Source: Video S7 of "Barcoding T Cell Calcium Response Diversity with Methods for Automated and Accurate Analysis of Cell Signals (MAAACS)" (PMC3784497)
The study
The authors load mouse T cells with a calcium dye, film them by confocal microscopy, and use their own software (MAAACS) to detect each cell, follow it from frame to frame and measure its calcium signal. The cells used in the study are 3A9 T cell hybridomas or naive CD4+ T cells, on antibody-coated surfaces or on COS-7 cells acting as antigen-presenting cells. The caption does not say which cells or which stimulus this movie shows.

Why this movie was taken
It illustrates the last step of the tracking, with trajectories drawn over the cells of the raw movie (Video S1). Green is most likely the calcium dye BD PBX (brighter when calcium rises). The lines are the reconstructed trajectories; in the matching figure their colour codes the fluorescence intensity. One panel; single-plane confocal images about 7 s apart; the printed clock (min:s) runs from 00:00 to 34:53. The length of the scale bar is not stated for the movie (20 µm in the matching figure).

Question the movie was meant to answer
Where does each T cell go over time, and what does its calcium signal do along the way?

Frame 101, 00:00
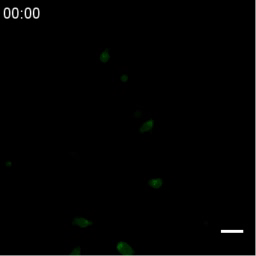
The movie's opening title identifies these as 3A9 T cells, a mouse line whose receptor is specific for hen egg lysozyme (HEL) (PMC7498671), stimulated by COS-7 cells with I-Ak and HEL. The COS-7 layer carries no signal here; the T cells hold a calcium dye, most likely BD PBX, which brightens as cytosolic calcium rises. In T cells generally, a receptor that binds its ligand activates PLCγ1. The IP3 this produces empties calcium from the ER, STIM1 senses the loss, and Orai1 channels open to let calcium in from outside. A sustained or repeated rise drives NFAT into the nucleus and usually slows or stops a crawling cell. The experiment therefore follows position and calcium together in each cell.

At the start, the few T cells in the plane are all dim, consistent with resting calcium and no strong response under way, though a single frame cannot establish a baseline. Several cells are elongated or drawn out to a point, suggesting they have already attached and polarised, perhaps to crawl, while others are small and round, probably loosely attached or cut by the focal plane near their edge. Brighter patches inside some cells may be dye held in organelles or thicker cytoplasm rather than local calcium release. Because the dye is not ratiometric, differences between cells could also reflect loading or focus. No trajectories exist yet.

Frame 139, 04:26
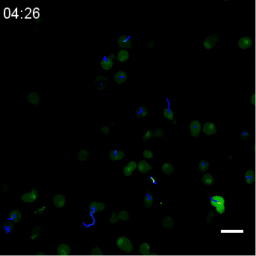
T cells are settling into the imaged plane, probably onto the unlabelled COS-7 layer, since dim round cells keep appearing throughout the field, and the first strong calcium rises now begin, one cell at a time. A central cell flares between 02:27 and 02:55 but is almost invisible by 03:44. Falling below its own resting level suggests it left focus or lost dye through a damaged membrane, rather than simply pumping calcium out.

A second cell, to its lower right, stays dim while shifting slightly, then flares by 03:23 and remains bright at 04:26. Its growing side lobe could be a protrusion, a bleb or a neighbour. This fits store release followed by Orai1 entry, probably triggered by receptor engagement, though the movie cannot show the trigger.

Most tracked cells only jitter in place. Two polarised cells clearly crawl, both while dim: one follows a curved path and slows after about 02:55 without brightening, and another appears right of the upper group by 03:51, runs straight for roughly its own length in half a minute, and stops by 04:33. Low calcium therefore permits migration, but a slowdown need not mean a calcium rise.

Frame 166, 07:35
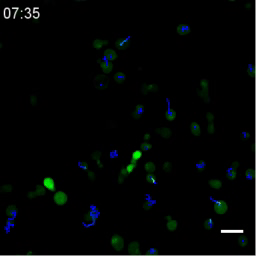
The T cells keep responding one by one, and their calcium rises now differ clearly in duration. The lower-right responder falls to near resting level by 05:15, then rises again by 06:25 and is fading by 07:35. These repeated pulses fit IP3-driven store release with intermittent Orai1 entry, as in other T cells, while SERCA and PMCA pumps clear calcium between them. At lower left, a round cell pulses for about a minute around 04:54, stays in place but dim from 06:04 to 07:14, and rises again from 07:28 beside a strongly flaring neighbour. Because it never left the plane, this is a second pulse rather than a return to focus.

An elongated central cell, or touching pair, brightens strongly between 06:32 and 07:00 as it narrows at the middle, possibly through calcium-driven actomyosin contraction. Up and to its left, a cell almost invisible until then flares within about 7 s at 06:25 and fades from view by 07:28, so release can start steeply.

The crawler on the curved path now only jitters, still dim, so its arrest needs no visible calcium rise.

Correction: a dim cell has reappeared where the first flaring cell vanished, making focus loss likelier than dye leakage, unless it is a newcomer.

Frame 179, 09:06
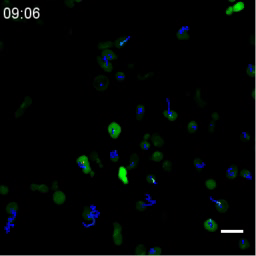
T cells now respond more often, each on its own schedule, and most rises are brief. The flaring lower-left cell is nearly at rest by 08:03, while the elongated central responder declines to dim by 08:24. Its lower neighbour then flares within about 14 s, ending at 09:06. Contact between them might matter, but the long gap and scattered responses elsewhere fit independent triggering better than a spreading wave.

Up and to the left of this pair, where a cell flared at 06:25 and faded from view, a dim cell appears by 08:24 and flares within one frame at 08:59. It is probably the same cell returning to focus. Because its outline is already clear before the jump, the flare itself is a calcium rise. The cell at the end of the straight downward track has already stopped when it flares from 08:24 to 08:38, so its arrest precedes this rise. Further left, another cell brightens by 08:24, dips at 08:52 and brightens again by 09:06, two peaks about half a minute apart, probably repeated bursts of store release and Orai1 entry.

The round lower-left cell holds a plateau after its second rise. It was dim just before, so heavier dye loading cannot explain this; Orai1 entry probably continues.

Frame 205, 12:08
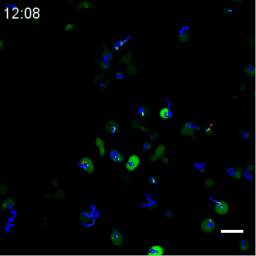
The T cells are now firing repeatedly, supporting a receptor signal that persists while store release and calcium clearance alternate. The left-hand pulsing cell loses its signal by 09:34 and rises again by 11:40, so its paired peaks give way to about two minutes of near rest, and continuous Orai1 entry is doubtful. The cell on the straight downward track flares again by 12:08, over three minutes after its first rise and with little net travel between.

Durations still vary. A long cell at lower centre flares at 09:13 and is dim again by 09:48. An upper-central cell is bright only around 10:09, and the cell up and left of the central pair fades by 10:37, whereas the lower-right cell flares by 10:37 and declines slowly through 12:08. That slow decay probably reflects lingering Orai1 entry or slower SERCA and PMCA clearance. A right-hand cell brightens by 09:34, then shifts slightly as its signal falls by 10:37, although its shrinking outline means focus loss may contribute.

At 12:08 a dim neighbour of the earlier central pair lights up, but so does a distant cell at the lower edge, so independent timing remains likelier than a spreading wave.

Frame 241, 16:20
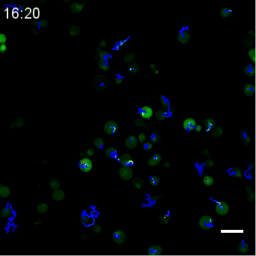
The T cells keep pulsing rather than settling at a common plateau. An elongated cell, or touching pair, near the centre is raised at 12:50, low at 13:32, raised at 14:14, low by 14:56 and weakly raised again at 15:38. Two similar pulses and a weaker third, one to two minutes apart, would fit cycles of store release and SERCA refilling, though changing shape or focus could contribute. The left-hand pulsing cell gives a short pulse at 13:32, falls low, then flares again at 16:20, nearly three minutes later, so cells differ in rhythm.

Not every response is brief. A lobed cell right of centre brightens by 14:56, rounds up and is still bright at 16:20, probably because Orai1 entry continues while calcium helps it lose polarity. Left of centre, a thin cell flares from 12:08 and is seen with broad branches by 12:22. It begins to shrink within about 15 s while still raised, and becomes compact after its signal falls. Part of this apparent spreading may be thin processes becoming visible as the dye brightens, but retraction that starts during the rise fits calcium-driven actomyosin contraction.

A lower cell flares at 15:38 and is dim by 16:20. Separated cells light up as it fades, again favouring independent triggering.

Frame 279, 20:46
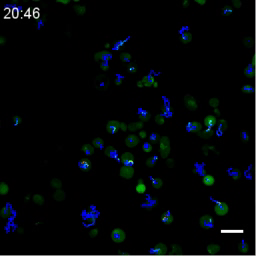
The T cells go on cycling between raised and near-resting calcium while most tracks barely lengthen, so arrested cells still signal. The bright central cell is dim by 17:02, flares again at 18:33 and is dim by 19:15. A lower cell is bright at 17:02 and 18:33, low between, then only weakly raised by 20:46. At the straight downward track, a stretched cell pulses at 18:05 and 19:01, less than a minute apart, without rounding up, and the cell on the diagonal track near the top flares at 19:15. The small lower-right cell shrinks to a faint spot by 17:44, rises weakly at 18:12–18:26, then flares fully at 20:46. Such different intervals probably reflect each cell's own receptor input, store refilling and Orai1 entry, although focus could deepen the small cell's dips.

The right-of-centre cell that was still bright at 16:20 fades by 17:51, rises again by 19:15 and falls by 20:46, so its response is better described as long pulses.

Below the top centre, a cell or cluster becomes ringed by small rounded lobes from 17:02 onward. Without a strong calcium rise, this may be membrane blebbing, perhaps in a dying cell, or simply several small cells touching.

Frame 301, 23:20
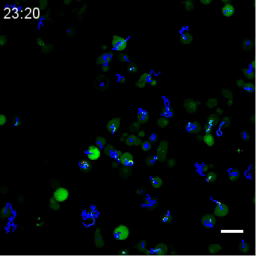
The T cells still discharge and clear calcium on their own schedules, and two widely separated cells now give repeat pulses at a similar interval. The lower-centre cell and the cell on the straight diagonal track near the top are both bright by 21:35, near rest or invisible by 22:31, and raised again at 23:20. Onset to onset this is just over two minutes, the same as the diagonal cell's previous interval. In Jurkat T cells such oscillations are driven mainly by cycling CRAC (STIM–Orai) channels, with a smaller part from IP3 receptors (PMC10641176), so store depletion and renewed entry may set the pace here. Their matching phase is probably coincidence, since the cells between them do not follow it.

Other rises are briefer: a touching central pair flares from 21:00 and is much dimmer by 21:35, and two touching cells right of centre are bright at 22:52, only one remaining moderately raised by 23:20. Contact could couple such pairs. The cell just above the left-hand pulser and a distant lower-left cell are dim at 22:52 but bright by 23:20, so onset is fast; the left-hand pulser itself gives only a modest pulse at 21:00.

One round cell left of centre draws out to a point during a modest rise at 22:31, so calcium elevation does not always round cells up.

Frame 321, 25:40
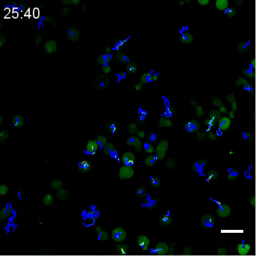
The T cells still fire independently, and neighbours keep different rhythms. The cell just above the left-hand pulser falls to near rest by 24:09, flares again at 24:51 and is fading by 25:40, a gap of about a minute and a half. The pulser itself, close beside it, stays near rest throughout, so neither contact nor a shared local signal drives both; each probably depends on its own receptor input and store refilling.

The two cells I noted pulsing in phase now diverge: the one near the top is nearly invisible by 24:16 and remains so at 25:40, probably partly through focus loss, while the lower-centre one declines slowly. This supports coincidence.

Rise and decay are clearly asymmetric in a touching pair at upper left. Both bodies flare within one frame at 23:34; the smaller disappears by 24:23, probably leaving the plane, while the larger fades over two minutes. Rapid store release and Orai1 entry followed by slower pump clearance would explain this. A pointed cell at the lower edge flares by 24:02 and rounds up by about 24:58 while still raised, consistent with calcium-linked loss of polarity. Below the central cluster, a dim cell brightens by 24:02 and is still raised at 25:40, suggesting continuing Orai1 entry.

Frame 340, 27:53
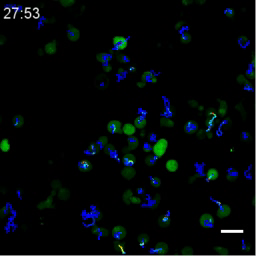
The T cells keep cycling, and rise and decay still differ between them. The elongated cell in the central cluster flares by 26:08, draws out a short tail while still raised at 26:22, falls near rest by 26:50 and flares again by 27:53, so elevation does not immediately remove polarity. Its interval of nearly two minutes again fits store refilling and renewed Orai1 entry between pulses. A round neighbour, faint but in place throughout, begins to brighten by 27:11, is fully bright from 27:18 to 27:46 and starts to decline around 27:53; the gradual start before a steep jump may reflect IP3 receptors reinforcing their own opening through released calcium.

In three adjacent cells left of centre, the two outer ones both rise at 26:29 while the one between them stays dim until about 27:11 and peaks after 27:25. The leftmost declines slowly; the third fades by 26:57 and pulses again at 27:39–27:46. A wave would have to skip the middle cell, so it is unlikely. The bright right-of-centre cell almost disappears by 26:22, perhaps partly by leaving focus.

The cell on the diagonal track near the top flares strongly again by 27:46, over four minutes after its last onset, having been nearly invisible for more than three.

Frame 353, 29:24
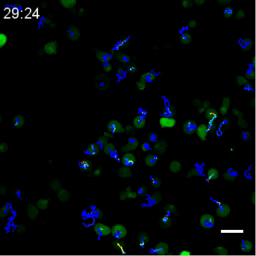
The T cells switch off and on in turn, and this interval shows that calcium can be cleared quickly. The elongated central cell, still bright at 28:07, loses most of its signal by 28:21 while staying in place, so the slow decays seen earlier are not a general rule. Orai1 entry probably stops abruptly here while PMCA and SERCA pumps keep working. Its round lower-right neighbour fades almost to nothing by 28:42, then reappears faintly from 29:10. Pumping below rest is possible, but a shift in focus explains this as easily. The cell on the diagonal track near the top also disappears again by 28:42.

New responders are scattered: the left-hand pulser flares from 28:14 to 28:49, its first strong rise in over seven minutes, a lower-left cell is raised around 28:21–28:42 and then fades, a right-of-centre cell climbs from 28:56 to 29:10, and another above the central cluster, visible but dim, flares between 29:10 and 29:24. Such separated starts favour each cell's own receptor input over a shared wave. The right-of-centre cell is drawn to a point at 29:24 while still raised, again showing that elevation does not immediately round a cell.

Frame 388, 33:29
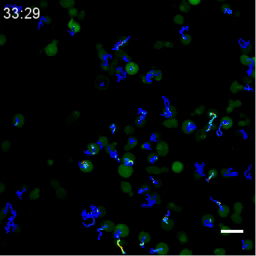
The T cells still pulse independently, and a newcomer shows that polarising does not require a strong calcium rise. It appears below the central cluster by 30:48 as a small, dim, round cell, then widens and elongates by 32:05 and has a thin tail by 33:29. It probably landed and spread on the COS-7 layer, where actin can drive polarisation at low calcium. Arrival therefore need not bring a flare at once.

The flaring cell above the central cluster is near rest by 30:06. The two right-of-centre cells bright at 30:06 lose most of their signal by 30:48, one nearly vanishing, so focus may contribute. By contrast, a cell in the central cluster flares by 30:48 and declines slowly through 33:29, probably with lingering Orai1 entry; the cell touching it barely changes, so contact alone does not pass the signal on.

The left-hand pulser flares around 31:37, dips by 32:05, rises weakly at 32:40 and is raised again by 33:29, while the cell just above it flares between 32:47 and 33:15, so these neighbours again keep separate time. A lower cell's rise at 32:40–32:47 is gone by 33:29, and an isolated round cell right of the newcomer flares at 33:01.

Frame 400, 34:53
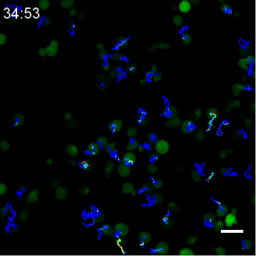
The T cells are still pulsing asynchronously at the end, and one response links a strong calcium surge with a change of shape. At lower right, a two-lobed cell, or touching pair, warms slightly by 34:11 and flares throughout by 34:25. Its upper lobe then narrows and dims while the lower part stays bright and compact at 34:53. In a single cell, this would fit store release and Orai1 entry driving actomyosin retraction; in a pair, one partner recovers or leaves focus first. Yet an elongated, tailed cell right of the central cluster also shortens and rounds by 34:53 without a visible rise, so retraction does not require one.

Clearance again varies. A central cell flares at 33:43 and is low by 34:11, whereas an isolated round cell fades steadily until nearly invisible by 34:39, perhaps helped by focus loss. Another central cell rises by 34:11 and remains raised, and the large cell right of the cluster flares only at 34:53. With most tracks barely longer, signalling continues during arrest, probably through each cell's own receptor input.

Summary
These 3A9 T cells, on COS-7 cells with I-Ak and HEL, probably receive lasting receptor input, which in T cells generally drives IP3-mediated store release, STIM1 sensing and Orai1 entry, while SERCA and PMCA clear calcium. The movie shows the resulting dye signal, not these molecules. At 00:00 a few dim cells, some elongated, lie in the plane; roughly 35 are visible by 09:06, 50 by 20:46 and 60 at the end, most likely by settling. The first strong flare in mid-field comes at 02:41, and asynchronous rises, roughly 150 steep ones in all, continue to 34:53 without a common plateau. The number of rises grows about as fast as the number of cells. Many start within one or two frames (7–14 s). Some last under a minute; others decay over minutes. Several cells repeat, at intervals from under a minute to over seven. Clearance can be fast, as in the central cell at 28:07–28:21. Nearby cells do not light together more often than chance predicts, which favours each cell's own trigger over a wave, though occasional coupling of touching pairs is not excluded. Most tracked cells jitter in place, a few crawl early and then stop, and both rounding and tail formation occur with or without a visible rise. Cells also slip in and out of focus, so some apparent dips may not be calcium.

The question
Partly answered. Most tracked cells stay within about a cell diameter or two, their tracks becoming tangled rather than longer (09:06, 20:46, 34:53). A few make short directed paths, such as the straight downward and diagonal tracks, laid down largely by 09:06. Calcium along the way is mostly low with intermittent rises: arrested cells still flare, as on the diagonal track at 27:53, and other cells stop while dim. Movement and calcium are therefore not tightly linked here. In human T cells in microchannels, too, brief peaks were unrelated to speed, while longer rises went with pauses (PMC5747518). The movie cannot supply amplitudes or causes: the dye is not ratiometric, the COS-7 cells and their contacts are not visible, there is no antigen-free control, some bright cells carry no track (central cell, 27:53), and some tracks outlast their visible cell.

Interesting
1. Some tracks suggest cells that move while raised. A lower-edge track and one right of centre carry raised-intensity coding along much of their length (27:53, 34:53). Calcium may not be a sufficient stop signal, or these cells may be displaced passively. Confidence is low: the colour scale is unstated, the lower-edge cell is cut by the field border, and the right-of-centre track passes through a time with almost no visible cell (about 14:56), so it may join two cells. Test with a ratiometric dye, and measure speed before and after ionomycin or Orai1 block.

2. Pulse intervals change within one cell. The left-hand pulser flares at 16:20 and 17:51, then has no strong rise between 21:00 and 28:14; the cell on the diagonal track flares three times about two minutes apart (19:15, 21:14, 23:20), then not for over four. Receptor input or store refilling may vary. Confidence is moderate for the change, low for the cause. Test by imaging ER and cytosolic calcium together while varying ligand density.

3. One large cell near the upper cluster remains a faint ring, almost immobile and without a seen flare, from 09:06 to 34:53. It may be dead, leaky or poorly loaded. Confidence is moderate that it is unresponsive. Test with a viability dye and terminal ionomycin.

